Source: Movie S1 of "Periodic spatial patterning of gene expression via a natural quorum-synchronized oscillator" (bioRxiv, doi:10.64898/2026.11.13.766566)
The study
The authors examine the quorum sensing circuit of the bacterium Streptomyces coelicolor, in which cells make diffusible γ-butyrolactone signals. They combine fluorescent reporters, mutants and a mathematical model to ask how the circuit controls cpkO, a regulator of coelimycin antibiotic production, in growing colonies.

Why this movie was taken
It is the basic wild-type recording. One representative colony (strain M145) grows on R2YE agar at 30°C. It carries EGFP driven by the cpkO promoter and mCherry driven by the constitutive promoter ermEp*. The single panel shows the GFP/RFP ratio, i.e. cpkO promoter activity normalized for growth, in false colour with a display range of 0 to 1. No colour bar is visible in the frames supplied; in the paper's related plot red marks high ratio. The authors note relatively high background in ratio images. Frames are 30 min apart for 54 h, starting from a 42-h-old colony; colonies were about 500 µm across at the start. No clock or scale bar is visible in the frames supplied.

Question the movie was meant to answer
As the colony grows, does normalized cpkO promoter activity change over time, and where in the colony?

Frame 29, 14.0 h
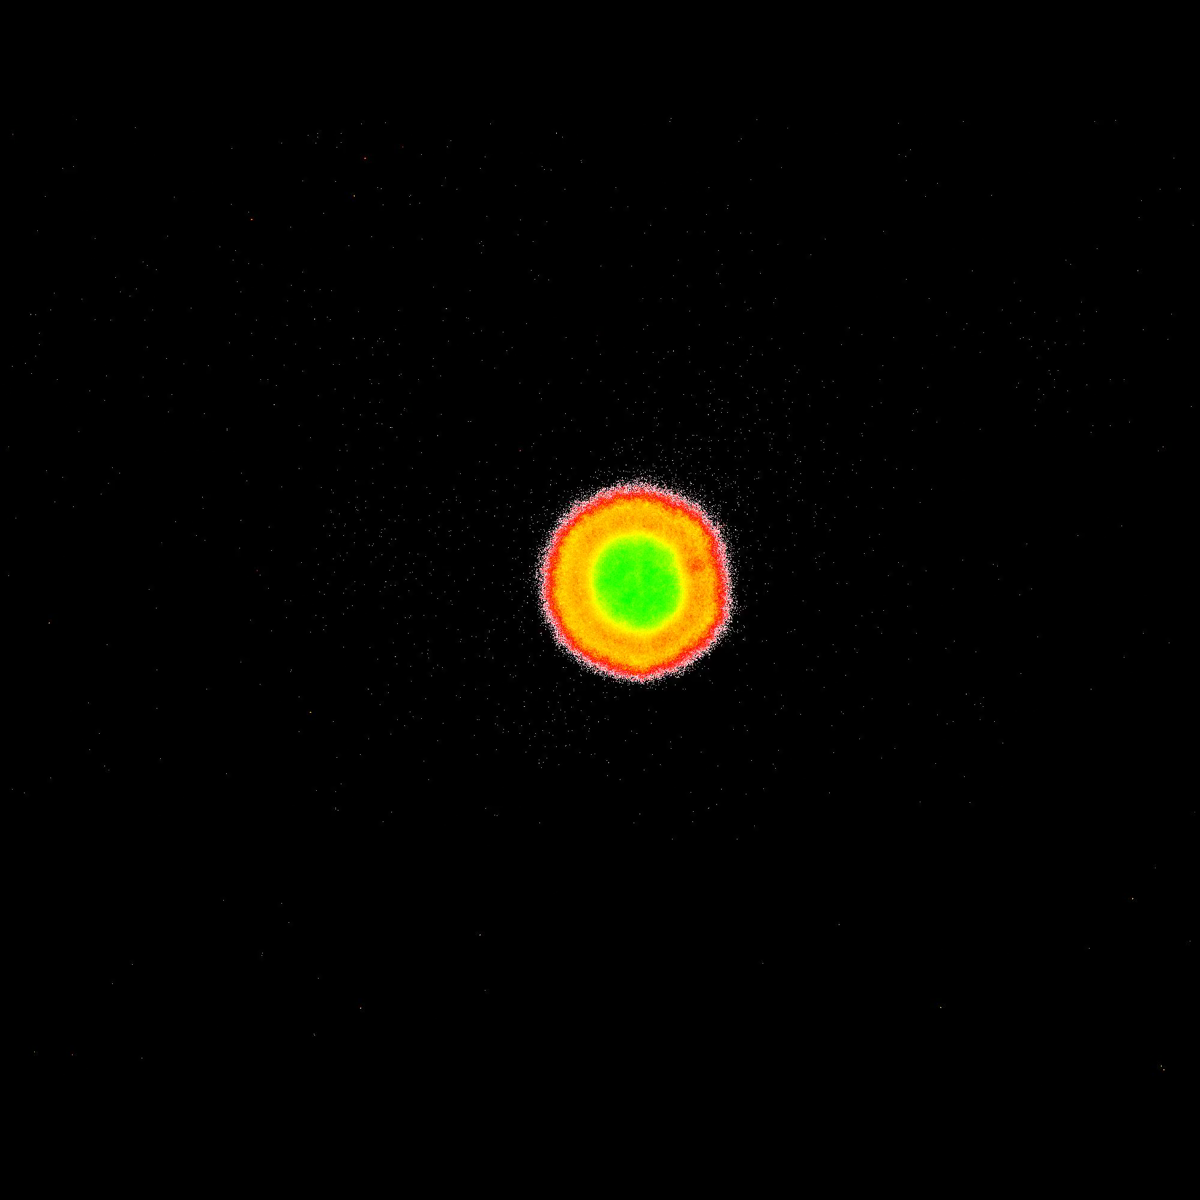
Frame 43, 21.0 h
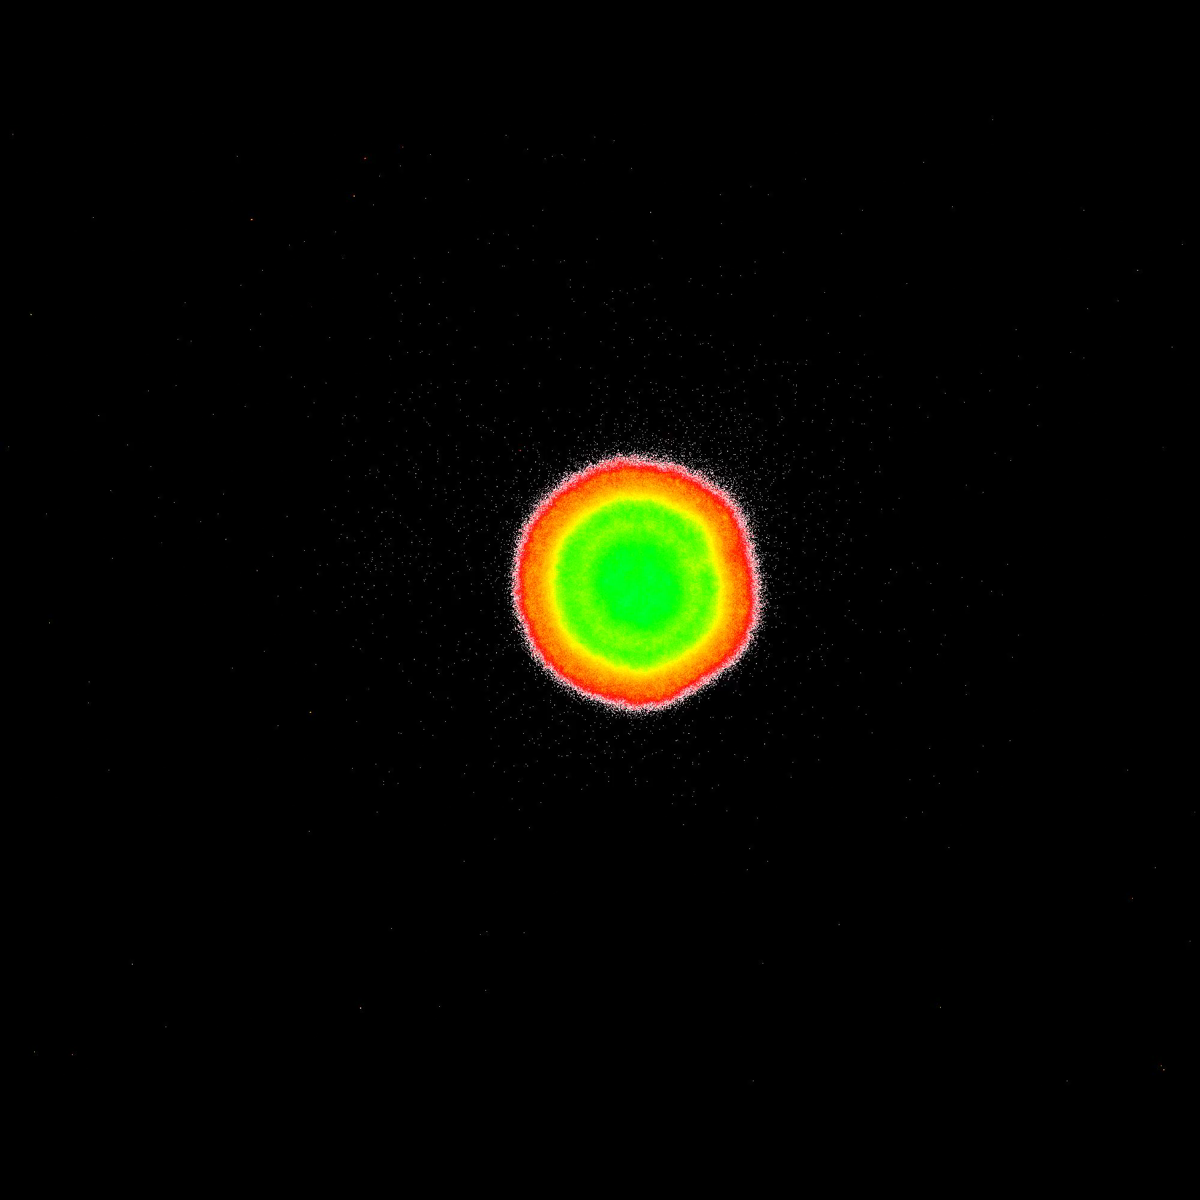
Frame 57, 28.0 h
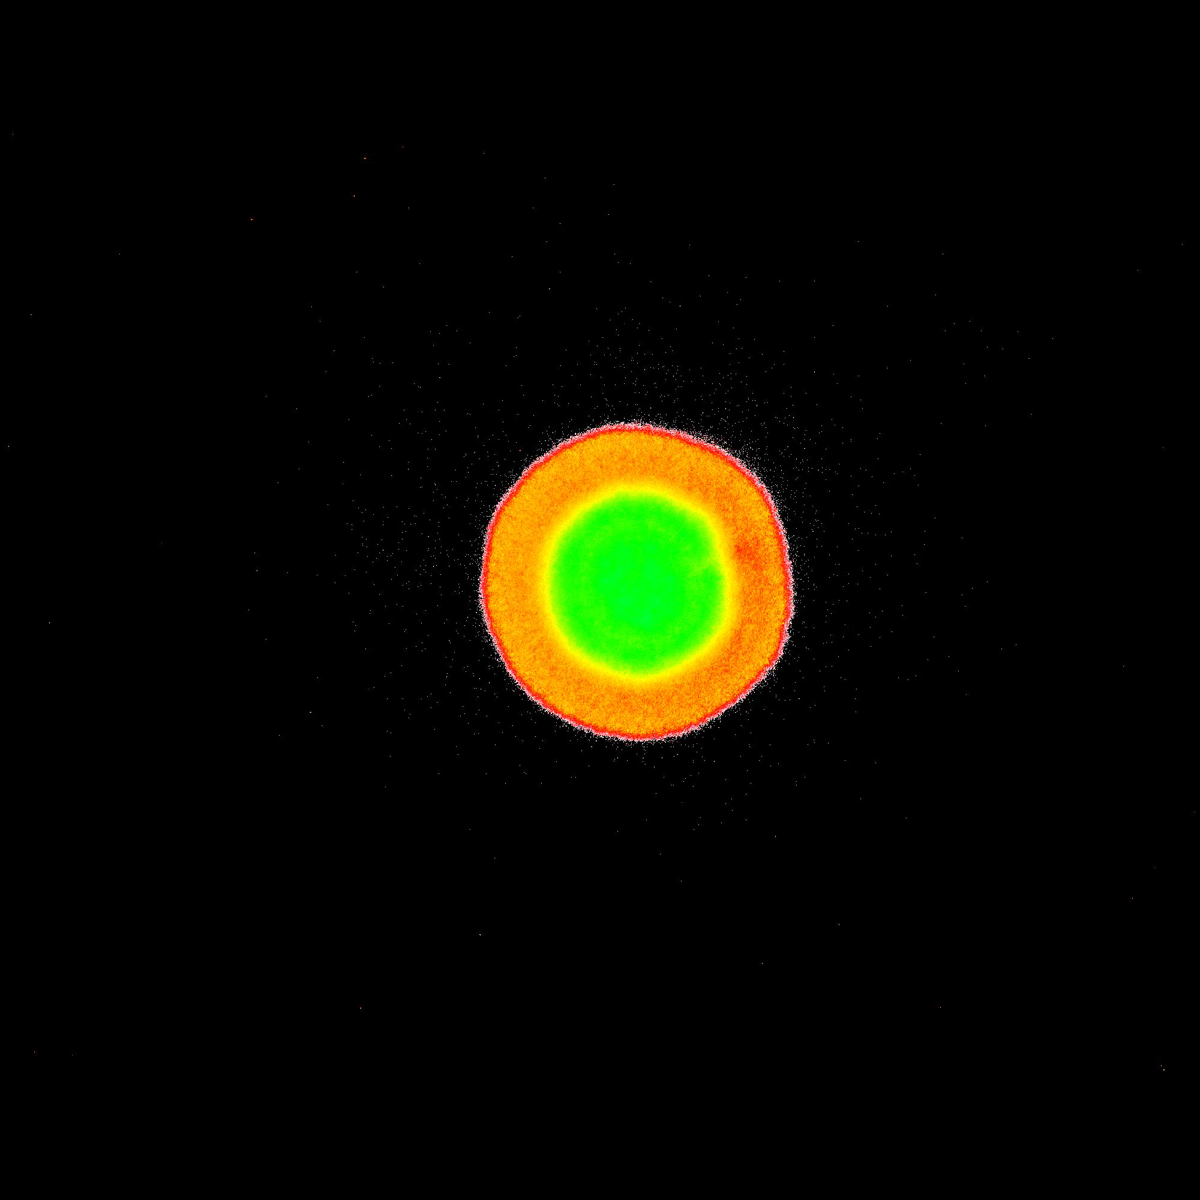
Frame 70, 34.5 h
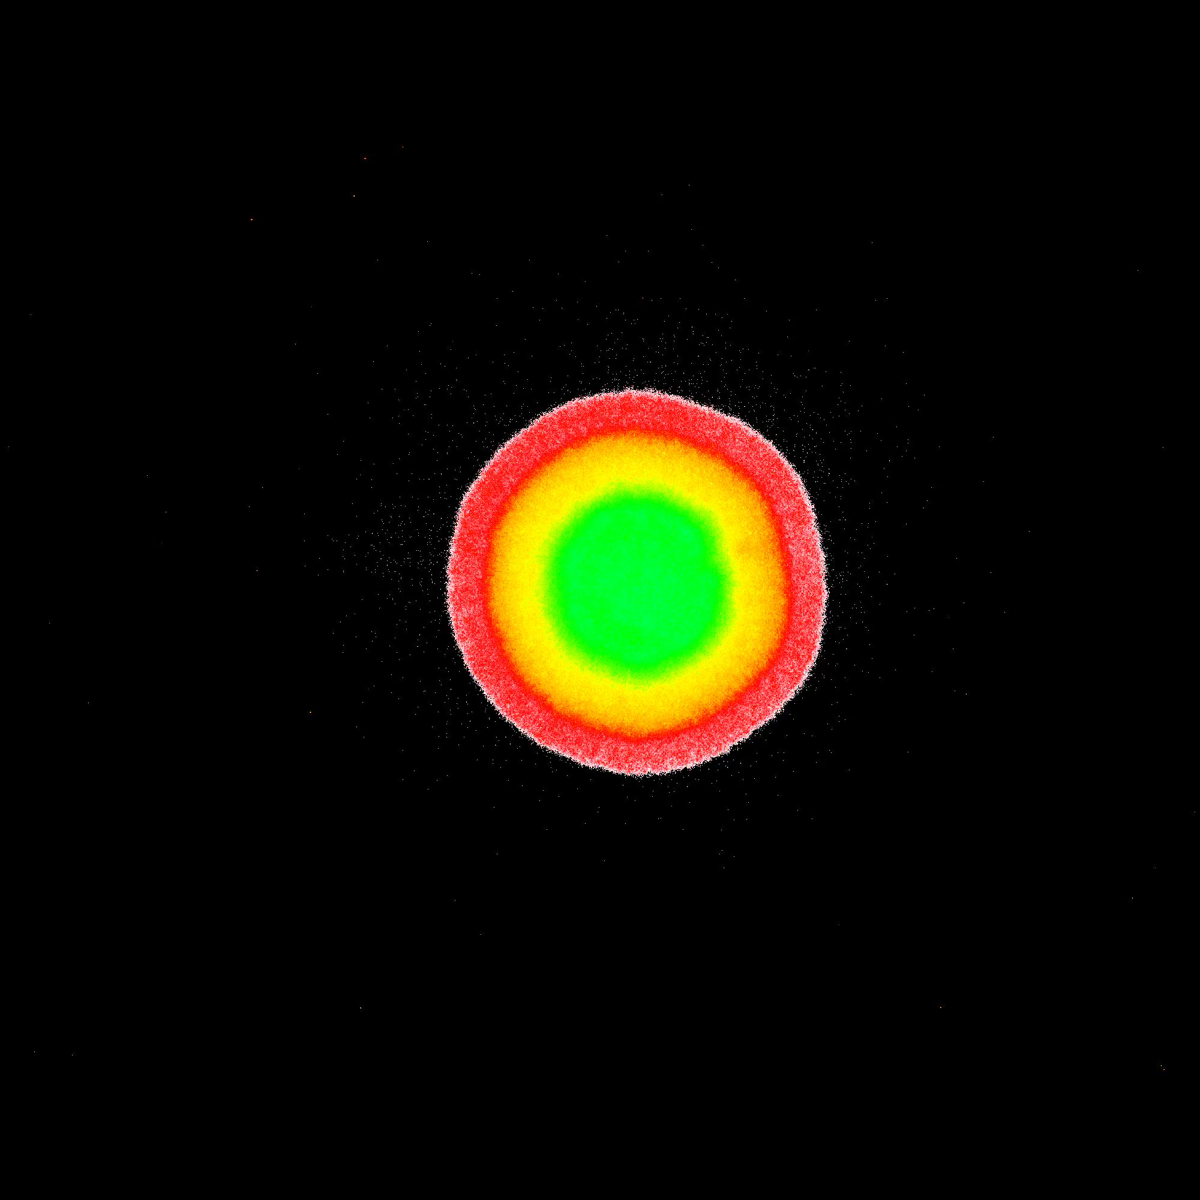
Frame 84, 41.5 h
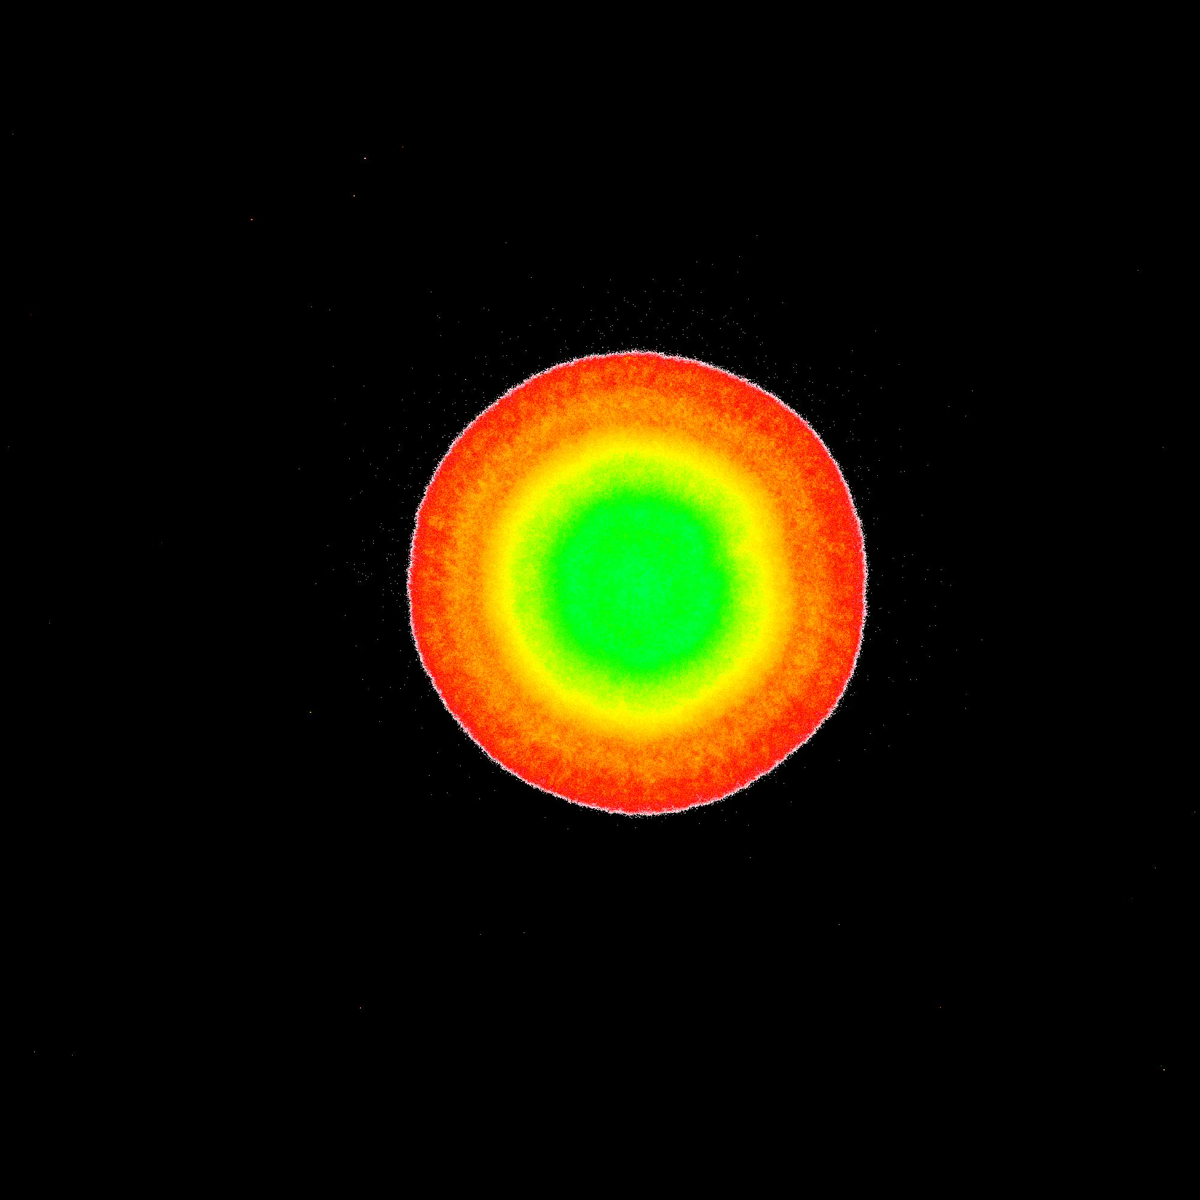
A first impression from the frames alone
Repeated pulses of normalized cpkO reporter output in one undisturbed wild-type colony. Seen: the EGFP/mCherry ratio in the newest mycelium rises and falls four times (peaks near 10.5, 23.5, 34.5 and 45 h), and a fifth rise is under way at 54 h. Hyphae of different ages within the responding zone, and on all sides of the colony, rise and fall nearly together. Established: SCBs lift ScbR repression of cpkO, and ScbR2 is thought to restore repression. The background implies a switch, not a rhythm. Inference: delayed negative feedback paced by a diffusible signal could produce the cycle, but neither SCBs nor repressors are imaged. Stable EGFP also means that each fall needs dilution or mCherry catch-up.

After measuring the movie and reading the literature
Antibiotic-control gene pulses repeatedly at the colony rim
In one growing Streptomyces colony, a reporter for an antibiotic-control gene brightens and dims around the whole rim about every 11 to 13 hours, which is the main result the source paper already reports.

What cannot be tested comes first: the movie holds only a ratio, from one colony, and the paper's other movie is a simulation. The cause must be judged from figures.

A Streptomyces coelicolor colony grows outward as a disc, with its youngest hyphae at the rim. The first reader saw the cpkO reporter brighten and dim there four times, and that is correct. With colours converted to ratio, the rim peaks at 10.5, 23.5, 34.5 and about 45 h, then rises again. All 12 of 12 sectors show all four peaks, with one sector two hours late on the fourth.

Hyphae of different age peak nearly together. Of 122 fixed positions, 49 show a separate peak after the edge passes, and 47 of these fall in the four pulses. Within a pulse, the edge arrived over 5.5 to 7 h, yet peaks span one hour. This argues against a simple timer started by the passing front. But 73 positions show no separate peak, and deep in the colony the late peaks only move inward with growth.

Two measurements complicate the picture. In about a dozen frames the ratio jumps everywhere at once, probably from background subtraction. Removing the jumps leaves four of four peaks, but they shrink from 0.21 to 0.07, and the fifth rise becomes small. Also, the edge slows near 8 and 21 h, shortly before the first two ratio peaks. The edge is drawn from the ratio image, so this may be an echo of the signal; a growth cycle that changes dilution is a rival I keep at about 8%.

The interpretation is well supported by the paper. Raw GFP pulses in 3 of 3 wild-type colonies without matching mCherry pulses. Repeated pulses are absent in 3 of 3 colonies each lacking scbA, scbR, or both repressors. In scbR2 mutants, one early pulse followed by a plateau is clear in 2 of 3. Two other reporters do not cycle, though their kymograph titles look swapped. Replicates had to be shifted in time to align, which speaks against a laboratory clock. Soft agar lengthens the period to 14 h. Signal and repressor levels were not imaged, and the reset by growth into signal-free agar is inferred.

None of this is new: number, period, replicates, mutants and mechanism are the preprint's headline. An earlier model of the circuit noted that oscillation was possible. What remains is modest: near-common timing across ages, a caution about late amplitudes, and a possible growth-speed link that needs bright-field images.

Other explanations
1. Background-subtraction or display artefact. For: one-frame jumps lift late values; per-frame subtraction in Methods; dim signals, about 6-14 GFP and 5-35 RFP units. Against: rises of pulses 1 and 2 contain no jump; four of four peaks survive removal. Under 3% as cause; near certain as contributor to late levels and to pulse 4's double top.
2. Growth-speed cycle changing dilution or mCherry. For: edge speed dips at 8, 21 and weakly 32.5 h, 2-2.5 h before the ratio peaks. Against: the edge is drawn from the ratio image itself, so the dips may follow the signal; only about three cycles; mean wild-type radius looks smooth; raw GFP pulses. About 8% as cause; the coupling could also be an effect.
3. Lamp, temperature or other clock-time driver. For: whole rim acts together, no log. Against: replicates needed time shifts to align; mutants and the other promoters lack the cycle. About 4%.
4. Fixed programme after the front passes. Against: slope of peak time on arrival 0.15-0.23, not 1; delays 2-10 h. Under 4%.
5. Other feedback, such as coelimycin precursors repressing the cluster (PMC11632069, abstract only). About 5% as sole cause; not excluded as modifier.

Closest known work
Nearest: the source preprint 10.64898/2026.11.13.766566 (opened): same observation, same interpretation. Left as new: only the peak-versus-arrival slope, the jump correction and the growth-speed dips, each from one colony.
PMC2444045 (opened by search terms): switch model of ScbA/ScbR; notes pulsed or oscillatory responses are possible with other parameters; one transient scbA/scbR surge; no colony rhythm.
PMC7384680 (opened by search terms): ensemble model of the circuit; mentions mRNA oscillatory behaviour; no colony rhythm in the passages read.
PMC8262882 (opened by search terms): reporters in S. coelicolor colonies; no match for cpk, pulse or oscillation.
Abstract only: PMC11635021 (biofilm clock-and-wavefront rings, different system), PMC9426452 (review of rhythmic rings); PMC9120067 (quorum-sensing gene pulses, asynchronous).

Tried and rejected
Splices or repeats: none. Drift: centre stable. Saturation: at most 5%. Halo outside the colony as a diffusing signal: rejected, resets in single frames. Hue-only colour order replaced by the true colour bar; only the choice of 45 or 47 h changed. "Growth is steady" withdrawn after a check. First age test used 24 hand-picked radii (16 with a peak); replaced by 122 radii (49 with a peak). The uncorrected version gave 76 of 129, some peaks created by jumps at 34, 41.5 and 52 h. Correlation of ratio with speed (-0.8 at -4 h) not used as proof: only about four cycles. Not possible: raw-channel or bright-field measurement.

